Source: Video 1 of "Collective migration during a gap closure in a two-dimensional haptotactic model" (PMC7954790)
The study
The authors use light-based patterning (PRIMO) to print fibronectin (FN), an adhesive protein, at graded density on flat glass. They grow MDCK cells (dog kidney epithelial line) on it and ask how a sheet with a cell-free gap behaves on graded compared with uniform FN.

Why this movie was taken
It is the example for the circular gradient. The adhesive pattern is a square about 764 µm wide; FN density falls from about 384 ng/cm2 at the periphery to about 32 ng/cm2 at the centre. Outside the square the surface is non-adhesive. One panel, transmitted light (the paper says DIC), no fluorescent marker, so the FN itself is not visible. No drug treatment is mentioned for this movie. A clock in minutes is printed at top left, from 000 to 319 min; the methods give one image every 2 min, but the file's exact interval is unsure. Scale bar 100 µm.

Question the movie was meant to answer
How do the cell-free area and the cells around it change over time, if at all, on graded FN?

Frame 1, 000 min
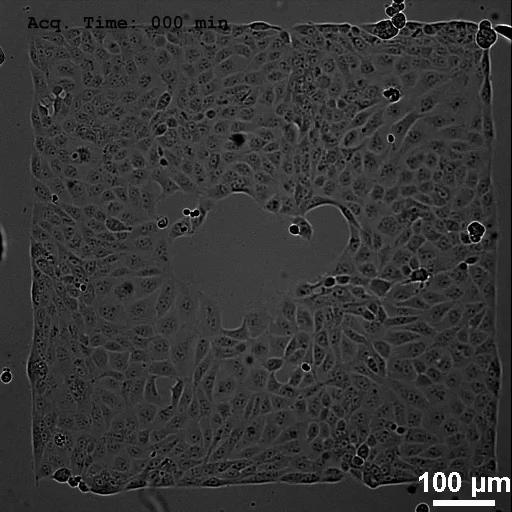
The system is a sheet of MDCK cells, kidney epithelial cells that hold their neighbours through E-cadherin junctions and grip fibronectin through integrins. In other MDCK gaps, closure combines edge cells crawling in on lamellipodia, which need adhesive ligand, with a shared actomyosin cable tightening like a purse string [PMC4510701]. In keratinocytes the cable alone can close ground with no ligand, but MDCK sheets failed to close such a 100 µm gap [PMC4309897], so ligand should matter here. Fibronectin is sparsest at the centre, so the movie tests whether cells will advance toward weaker adhesion.

At the start the sheet nearly fills the square and stops sharply at its non-adhesive border, where elongated cells line up along the boundary. The main gap, nearly 300 µm across, lies around the centre and so over the low-fibronectin region. Its margin is not uniform. Cells on the upper and upper-right side border it with smooth, inward-curving arcs, probably under tension along an actin cable, although actin is unlabelled. Cells on the lower-left side are broad and flat with thin, faint edges, as expected of spreading lamellipodia. Cells above are smaller and more crowded. A few much smaller openings, including one in the close-up, also interrupt the lower sheet. Round, refractile cells are probably dying, loosely attached or in mitosis. One frame cannot show whether any edge is moving.

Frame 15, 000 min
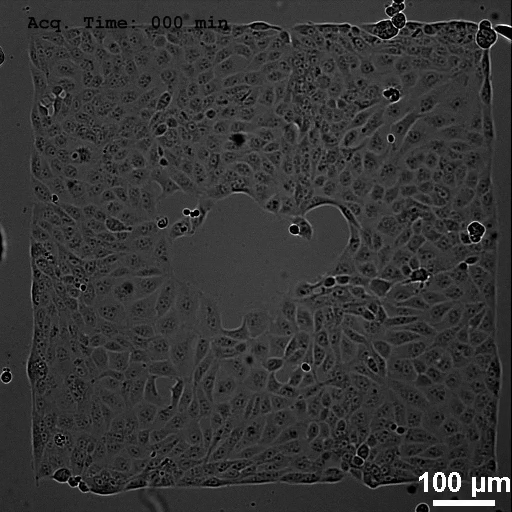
The sheet has not changed, because no biological time has passed: the clock still reads 000 min, and every cell keeps the same outline and position. Even the round, refractile cells, which should jiggle or drift within minutes if they are loosely attached, sit exactly where they were. This is most likely the first time point held on screen, so the stillness does not show that the margin is stalled, that the arcs are balanced under tension, or that sparse fibronectin is stopping the cells. Crawling and purse-string closure both remain untested.

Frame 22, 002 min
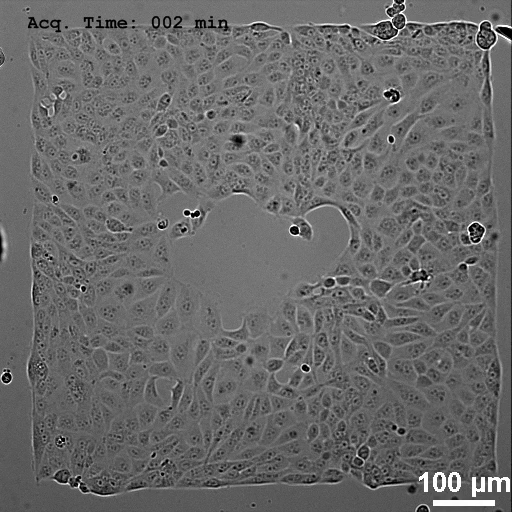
The sheet has now had its first two minutes of real time, and the gap margin has not measurably advanced or retreated. The upper and upper-right cells keep the same inward-curving arcs, and the flat lower-left cells keep the same faint edges; the overall brightening is an imaging change, not thicker or more spread cells. In other MDCK wounds, edges advance at roughly 10 to 30 µm per hour, so at most about 1 µm would be expected here, too little to resolve. The stillness therefore cannot distinguish crawling, purse-string closure or a stall on sparse fibronectin.

It does argue against rapid, large-scale retraction: no arc springs back and no neighbours visibly pull apart, so the junctions and adhesions hold the sheet together over this interval. The cluster of small refractile bodies at the upper-left margin shifts very slightly, consistent with loosely attached, probably dead, material.

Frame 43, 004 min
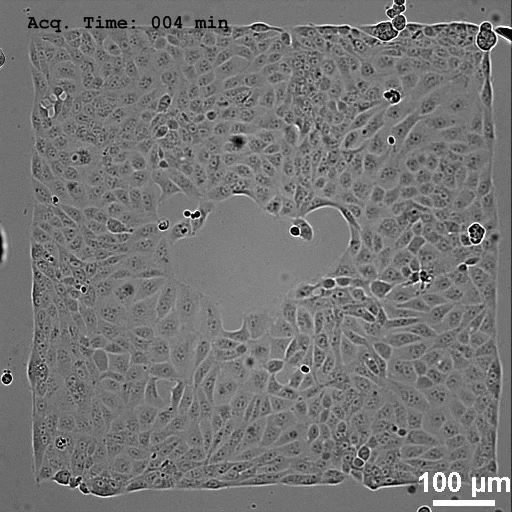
The sheet is still holding its shape at four minutes, with no resolvable closure or retraction. The upper arcs and the flat lower-left edges keep their form, and the few-pixel shift of the upper margin is shared by cells far from the gap, so it is stage or focus drift rather than cell movement. At typical MDCK speeds the edge would have moved only about 1 to 2 µm by now, so a stall on sparse fibronectin cannot yet be told from normal crawling. The small openings in the lower sheet also persist unchanged.

The clearest local change is in the dark, spiky body within the sheet to the right of the gap. It is a single compact body at 002 min, and a bright cleft now splits it into two similar halves while its knobs and thin tethers persist around it. This is most probably a cell in cytokinesis, blebbing as it pinches in two and still held by retraction fibres; no chromosome label confirms it, and a dying cell that fragments could look similar for a moment. Its neighbours keep their contacts.

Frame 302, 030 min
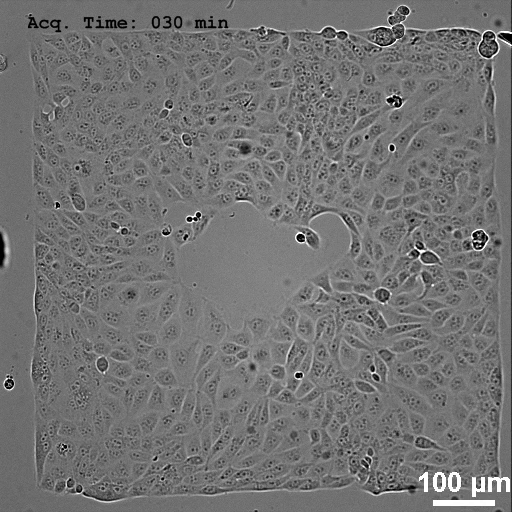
The sheet has begun closing from its lower side, while its smooth upper arcs have barely moved once the drift shared by the whole sheet is discounted. Cells at the bottom of the gap fill much of a concave notch, advancing about 10 µm, and at the lower right a row of compact, rounded cells flattens and extends a pointed front into the gap. The pointed front favours lamellipodial crawling onto sparser fibronectin. The notch is less clear, because in other MDCK gaps concave stretches close fastest, by purse string [PMC4510701]. By that rule the concave upper arcs should move too, so their lag may reflect anchored ends or crowding; actin is unlabelled.

The small opening in the lower-left sheet narrows to a slit and seals within roughly the first 20 minutes. Its small size and the denser fibronectin there could both help.

The halves of the spiky body separate, lose their blebs and respread as two cells by about 30 min, so it was dividing. Two more cells in the right-hand sheet become close pairs, near 12 and 28 min, and several others round up, probably for mitosis.

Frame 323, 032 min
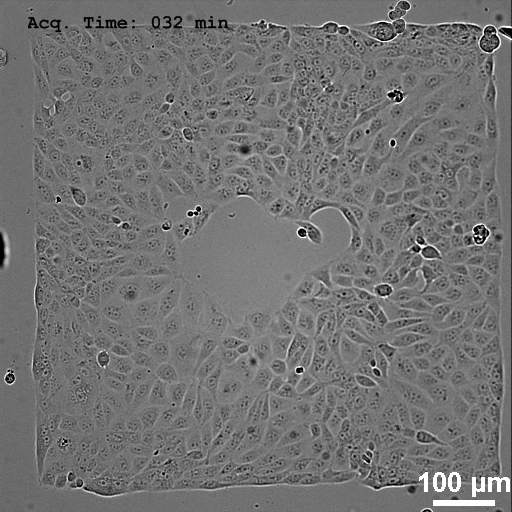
The sheet makes no resolvable progress in these two minutes. Its lower margin seems to advance and its upper arcs seem to retreat, but cells across the whole sheet, its outer border and loose material on the non-adhesive glass all shift together by about 9 µm, so this is stage movement, not migration. With that removed, the smooth arcs keep their curvature and the pointed front at the lower right keeps its place. The unequal closure seen by 30 min is therefore neither strengthened nor weakened, and crawling at usual MDCK speeds would add only about 1 µm.

One rounded cell in the sheet to the right of the gap changes from nearly circular to a wider oval while its neighbours hold their shapes. It may be a mitotic cell elongating toward anaphase, which can take only minutes, but there is no furrow or chromosome label to confirm it, and slight focus change could contribute.

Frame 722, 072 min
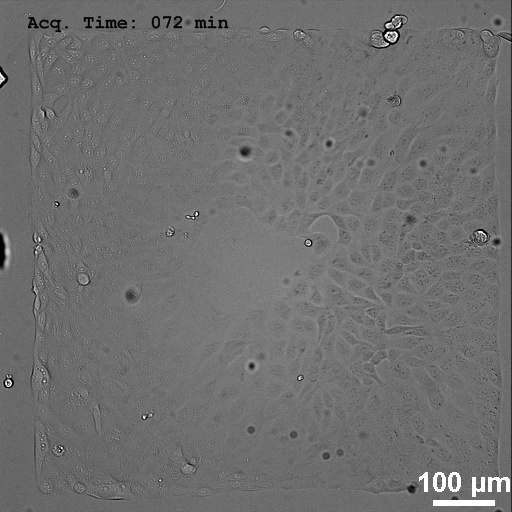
The sheet is now closing the inlet at the right of the gap by spreading around it rather than by visibly drawing in its arc. The narrow cell at the inlet's mouth broadens into a fan, while cells on the lower-right margin flatten and advance roughly 20 to 30 µm toward it, nearly cutting the inlet off from the main gap. The arc's crown stays close to its old place once drift is discounted, and its right limb bends slightly inward. This strengthens the case for crawling on fairly sparse fibronectin, probably by lamellipodia; a contractile cable may help shape the arc, but actin is unlabelled.

The oval cell noted at 032 min becomes two by 038 min, and the pair then flattens, so it was dividing. A rounded neighbour probably divides near 058 min.

Focus is progressively lost, worst on the left, so the fading is not cell thinning and progress of the left and lower-left margins cannot be judged.

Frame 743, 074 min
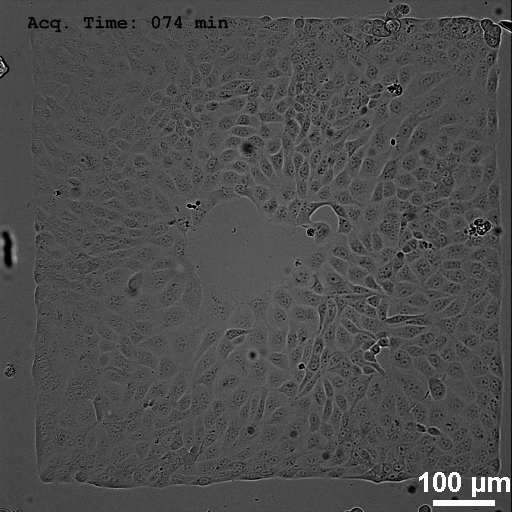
The sheet does not close measurably in these two minutes. The arc around the right-hand inlet and the fan-shaped cell at its mouth keep their form once the shared stage shift, about 16 µm, is removed. Restored focus does, however, show what the blurred left side has achieved: a continuous layer of broad, flat cells with thin, faint fronts borders the lower-left gap. The main gap, excluding the inlet, is now roughly 170 to 180 µm across, against nearly 300 µm at the start, so the sheet has covered substantial low-fibronectin ground, at an unknown moment during the defocus.

Several cells behind the left margin are elongated toward the gap, consistent with a crawling front pulling on followers through their junctions, though traction is not measured. The upper margin remains a smooth inward curve, so crawling below and tension above still fit. The bright-to-dark switch of rounded bodies comes from refocusing, not from sudden death. Small openings near the upper-left border and in the lower-right sheet remain unsealed.

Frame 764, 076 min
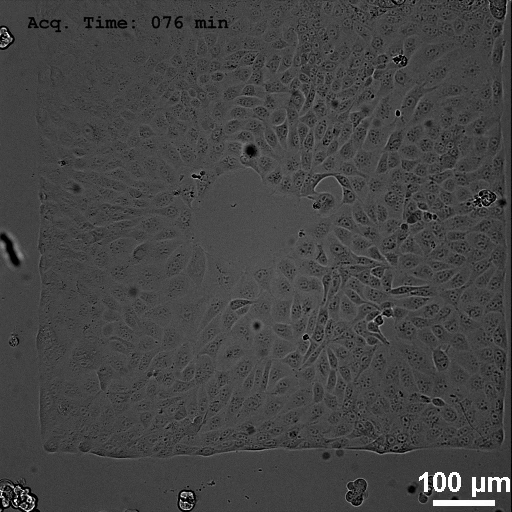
The sheet makes no resolvable progress toward closure in these two minutes. Its outer border, interior cells, attached debris and gap margin all shift together by nearly 50 µm, so this is stage movement and not collective migration. With that removed, the main gap is still roughly 170 to 180 µm across, the upper margin keeps its smooth curve and the broad lower-left cells keep their fronts. The arc cells and the fan-shaped cell still enclose the right-hand inlet, which has neither sealed nor sprung open, so this part of the margin stays mechanically intact.

The rounded body against the fan-shaped cell loses its bright centre but barely changes position relative to its neighbour. It may be a dying or loosely attached cell, but a slight focus change explains the difference as well, so engulfment or spreading cannot be claimed. The opening in the lower-right sheet also persists. Crawling, cable tension and slowing on sparse fibronectin remain undecided over so short an interval.

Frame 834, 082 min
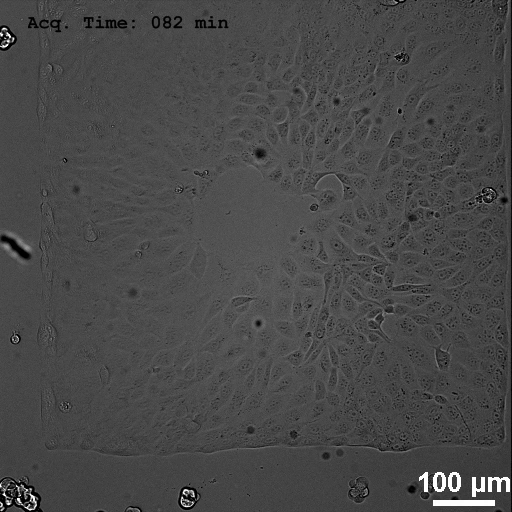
The sheet stays essentially static at its gap margin over these six minutes: the main gap is still about 170 to 180 µm across, the upper arc keeps its curve, and the right-hand inlet stays enclosed without sealing. Usual MDCK crawling would add only 1 to 3 µm, so this is not evidence of a stall on sparse fibronectin.

The rounded body against the fan-shaped cell moves several micrometres toward the main gap and becomes a compact sphere. It was therefore probably loosely attached rather than being engulfed.

Behind the left margin, a curved, rounded cell gives way to a close pair of small bodies, a possible division, though refocusing could have revealed them. The focal plane is probably rising there: flat cells fade while cells along the non-adhesive border, and one large rounded cell, sharpen. This suggests that those border cells stand taller, as expected where they cannot spread outward; it does not mean the others thinned or detached.

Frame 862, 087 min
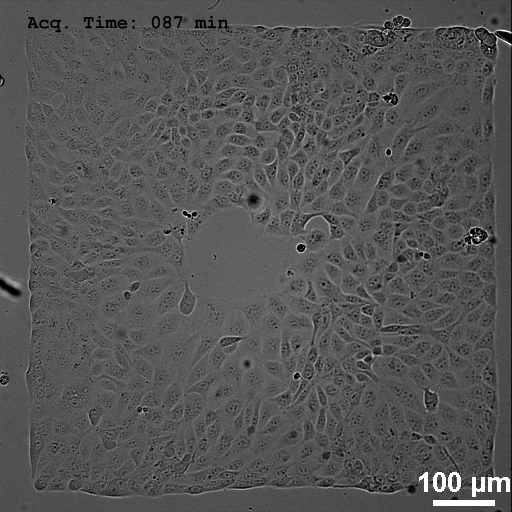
The sheet makes no measurable closure over these five minutes. It appears to jump by about 70 µm, but the border, inlet and attached debris all move with it, so this is stage movement. The main gap is still about 165 µm wide, the upper arc keeps its curve, and the right-hand inlet, its fan-shaped cell and the adjacent sphere keep their arrangement. The openings near the upper-left border and in the lower-right sheet persist too. Crawling would add only a few micrometres, so a stall on sparse fibronectin is not shown.

Restored focus confirms that the left sheet stayed continuous and well spread up to the gap. The close pair behind the left margin is now two smooth, compact ovals, which strengthens the case for recent daughters that have not yet respread, though death is not excluded.

A cell at the lower-left margin has contracted from a flat polygon, already narrowing at 082 min, into a compact teardrop whose thin tip stays anchored along the gap edge. A dark bar now crosses its body, so it is probably rounding for mitosis, with the bar its metaphase plate and the tip a retraction fibre, on sparse fibronectin at the free edge. Plain retraction is less likely but not excluded.

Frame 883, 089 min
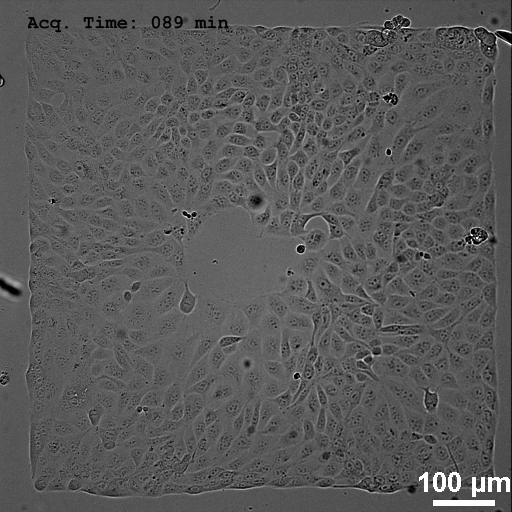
The sheet holds its position over these two minutes. With the stage steady this time, interior cells and the non-adhesive border keep their places, and the gap margin neither advances nor retracts measurably. The gap stays about 165 to 170 µm wide, the upper arc keeps its curve, and the fan-shaped cell still leaves the inlet unsealed. Expected crawling is only about 1 µm, so slowing on sparse fibronectin remains untested.

The teardrop cell at the lower-left margin keeps its drawn-out tip and the dark bar across its body, so neither is a single-frame focus effect. A persistent bar fits a metaphase plate better than simple retraction, although no furrow has appeared yet. The two compact ovals behind the left margin also persist without respreading, compatible with young daughters but not proof of division.

The dark, out-of-focus body above the upper margin slides about 5 µm while the cells around it stay still. It is therefore probably a dead or detached cell resting loosely on the sheet, not part of the margin.

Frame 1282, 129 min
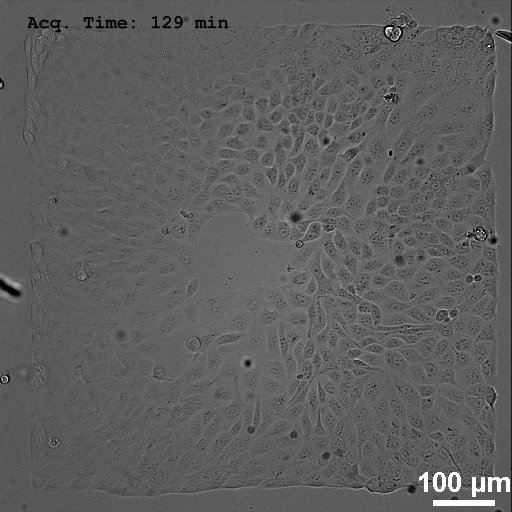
The sheet now obliterates the right-hand inlet. Over 40 minutes its crescent of bare ground shrinks gradually and is no longer resolvable by 129 min. The fan-shaped cell becomes a compact, slanted cell pressed against the arc as the arc's sides draw together. A contractile cable and that cell's movement probably cooperate here, which modifies my earlier emphasis on crawling alone, though actin is unlabelled. The main gap narrows by perhaps 10 to 15 µm at most and its upper curve persists; the left margin defocuses again, so slowing on sparse fibronectin is not established.

Division reaches the free edge itself. The teardrop cell at the lower-left margin squares off, a bright cleft splits it near 102 min, and its two daughters separate and spread by about 120 min, so weak adhesion there did not prevent division.

Behind the margin, a rounded cell in the lower-right sheet becomes a pair by 095 min and has flattened by 129 min. Near the right border another cell rounds, shows a dark central band, probably a metaphase plate, from about 100 min, and is a pair by about 119 min; an elongated neighbour contracts and divides near 120 min.

The dark body travels roughly 65 µm across stationary cells, strengthening the case that it is loose.

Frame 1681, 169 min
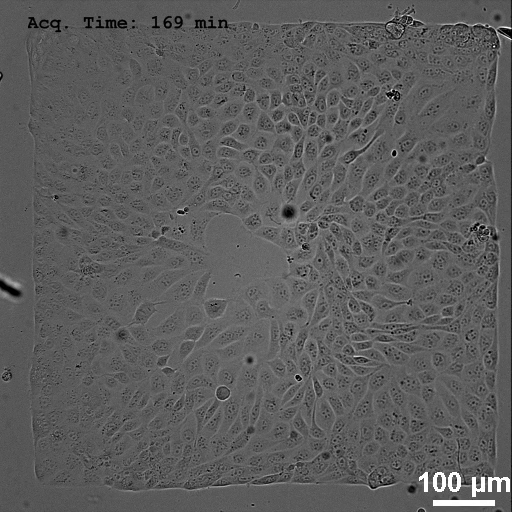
The sheet keeps closing the main gap, and still unequally. Better focus shows it is now roughly 130 to 140 µm wide, against perhaps 150 µm at 129 min. Elongated cells at the left and flat cells below have crept inward by about 10 to 20 µm, consistent with continued crawling onto sparse fibronectin, while the crown of the upper arc has hardly moved. That arc persists as a tight, smooth curve, so cable tension against firm anchors remains plausible. Beside it, flat cells now span the margin toward the former inlet, which stays sealed. The small sphere there looks dark and granular again only because focus returns, so its state is unchanged.

Divisions continue. At the lower left, a round cell blebs and becomes a pair from about 136 min, and a pointed cell farther back splits into two small, dark daughters near 140 min. Another cell there shows a dark central bar and has rounded by about 156 min, so it is probably in mitosis. Near the right border, a long-armed cell with a dark band contracts, splits near 148 min and respreads as two cells; its arms were probably retraction fibres, and the surrounding sheet stays continuous. Two close pairs in the right-hand sheet also respread. At the lower-left margin itself, two flat cells begin to contract from about 164 min.

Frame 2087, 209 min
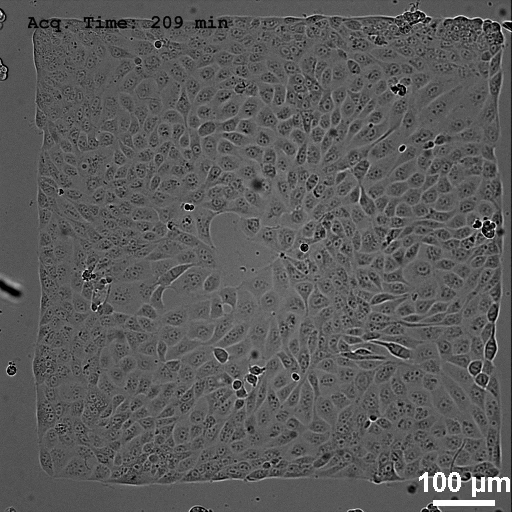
The sheet keeps shrinking the main gap, mainly from its right side, and the bare area roughly halves. With the shared drift removed using specks on the bare ground, the right-hand corner advances about 20 µm and the gap narrows from roughly 135 to 115 µm. The upper arc moves in slightly, perhaps under 10 µm, so it is slow rather than fixed; the faint lower edge shows no clear progress. Crawling by the right-hand cells, with some cable tightening, would fit. The former inlet stays sealed.

Division accounts for much of the disturbance behind the margin. The cell that rounded before 161 min divides near 183 min, the two cells contracting at the left and lower margin do so near 185 and 191 min, and two in the right-hand sheet near 187 and 201 min, several of them with blebs that give jagged edges. The rounding cells leave small bare openings: a crescent beside a daughter to the left of the gap from about 193 min, a wedge between the daughters below the gap from about 199 min, and a slot between two contracted cells farther left from about 187 min. Thick bright edges therefore mostly mark mitosis and unrespread daughters; general sheet failure is not shown. The dark body drifts about 70 µm further, confirming it is loose.

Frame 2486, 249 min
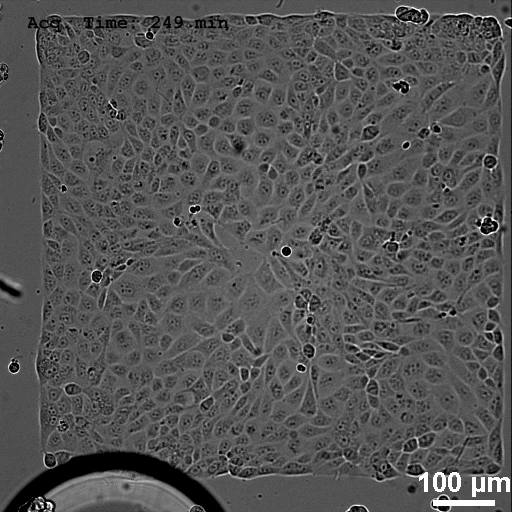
The sheet now nearly closes the gap over the ground where fibronectin is sparsest. The main gap shrinks from about 115 µm wide to a slanted slit perhaps 80 µm long and clearly narrower, though its lower edges are faint. Bare area is lost no faster than in the previous 40 minutes, but it is not lost only at a crawl, which argues against a stall on weak adhesion. The upper arc collapses as the cell at its right shifts inward about 20 µm and left-hand cells stretch into spindles pointing at the gap. Crawling and contraction probably act together, since fronts and followers both elongate; actin is unlabelled. The round sphere at the former inlet is carried steadily about 30 µm gapward, probably riding on, or drawn along by, the advancing right-hand sheet.

The openings left by dividing cells reseal: the slot to the left is gone by about 221 min and the crescent by about 229 min. A spindle-shaped cell beside the crescent carries a dark central band, divides with blebbing near 225 min, and its daughters respread. The rounded cell below the gap becomes a pair near 219 min and then respreads. At the far left, by contrast, a dark granular body contracts into a compact sphere by about 233 min and is probably dead or being shed. Compact, thick-edged cells persist to the lower right of the gap, and at least one divides.

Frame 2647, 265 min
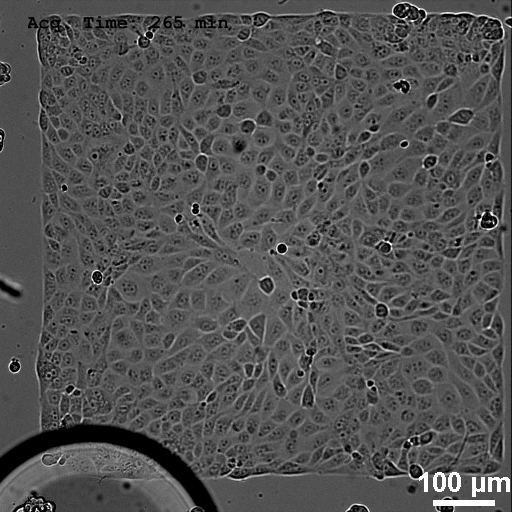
The sheet is now close to bridging its centre, the sparsest fibronectin. Spindle cells from the upper left push in and cover the upper end of the slit. The right-hand sheet creeps in too, carrying the sphere roughly 7 µm gapward. Only a faint bare patch seems to remain, perhaps 40 to 50 µm across, but its lower edge is too indistinct to call sealed.

The lower-right margin cell changes the other way. From about 251 min it contracts from a flat polygon into a compact, thick-edged body, either rounding for mitosis or losing its grip on the sparse ligand.

Several cells above and right of the gap also become compact and bright-edged. At the lower left, a rounded cell with a dark central band becomes a close pair by about 261 min, and a second thick cell is paired by about 253 min, so both were most probably dividing. Their neighbours near the corner seem to pull apart around thin tethers, as expected when rounding cells shrink. The expanding dark-rimmed disc is probably a bubble; cells remain visible through it, so it hides the corner, though it might also stress cells there.

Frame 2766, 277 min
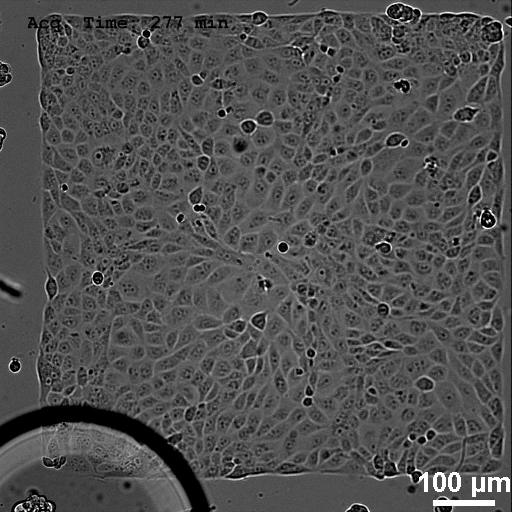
The sheet now appears to span the sparsest fibronectin. The upper-left spindle cells extend to meet the right-hand cells, and no clear bare patch remains, although a thin lamella and a small slit would look alike here. The sphere barely moves, so inward movement has slowed, as expected once opposing fronts touch.

The compact cell beside the former lower margin goes on to split. From about 271 min it becomes knobbly and a bright cleft parts it into two dark halves, most probably cytokinesis with blebbing on the sparsest fibronectin. Apoptotic fragmentation is less likely, since only two similar halves form and its neighbours stay continuous.

A rounded cell in the right-hand sheet shows the same blebbing split near 275 min, and a diamond-shaped cell above it turns ragged at its corners by 277 min, perhaps as it starts to divide. Both lie on denser fibronectin, so division is not confined to either end of the gradient.

Elsewhere, a left-border cell contracts into a thick spindle by 273 min, and the separated cells near the lower-left corner partly regain contact, so that disruption was at least partly repaired.

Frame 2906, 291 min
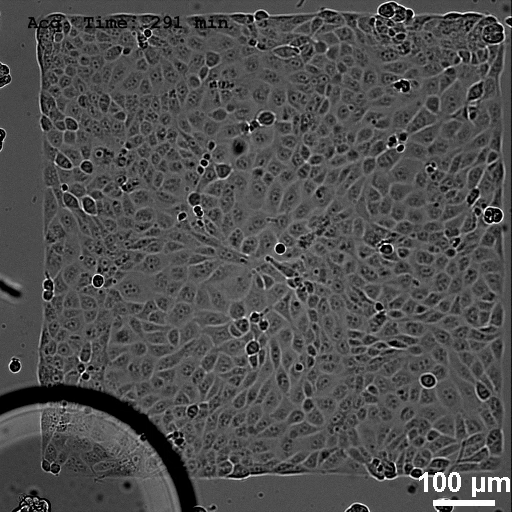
The sheet is now visibly multiplying behind its nearly closed front. The left-border spindle was rounding for mitosis: it carries a dark central band, probably its metaphase plate, until 289 min and is a stacked pair by 291 min. An interior cell below it, also banded, lengthens near 285 min and pinches into two. The thick-edged cell just below the centre becomes a pair near 285 min, and the diamond-shaped cell in the right-hand sheet near 279 min.

The two halves of the central cell spread into thin, curved profiles on either side of a bright boundary, as daughters do, and the split cell at right persists as a compact pair. Several left-hand cells newly round up. Division adds cells but does not by itself show what drove closure.

At the centre, no clear bare patch reopens, but a right-hand cell draws into a thick-edged spindle near the opposing tips, suggesting tension, incomplete spreading or early rounding. A smooth strip between them could be a lamella or a residual slit, so sealing remains unproven.

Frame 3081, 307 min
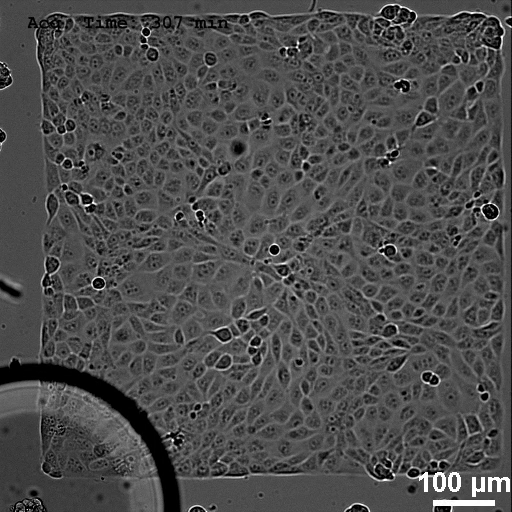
The sheet is consolidating its centre on the sparsest fibronectin. The right-hand spindle shortens into a compact, thick-edged polygon, and the strip between it and the upper-left tips narrows without any clear bare patch reopening. Surrounding cells still point inward like spokes, and the sphere drifts about 9 µm leftward, so some inward movement or local rearrangement probably persists. Sealing is now more likely, but thin lamellae are too faint here to prove it.

Proliferation continues on sparser and denser ligand alike. The round cell in the lower-right sheet becomes a pair by 297 min, and the banded cell near the bubble and the one at the right border do so by about 303 min. A rounded cell above the centre also appears to split. Just below the centre, two flat cells contract into thick-edged bodies, perhaps entering mitosis or pulling in weak contacts. A border cell contracts by 299 min above the earlier daughters.

The bubble now shifts up and to the left rather than simply expanding; cells inside its rim remain attached.

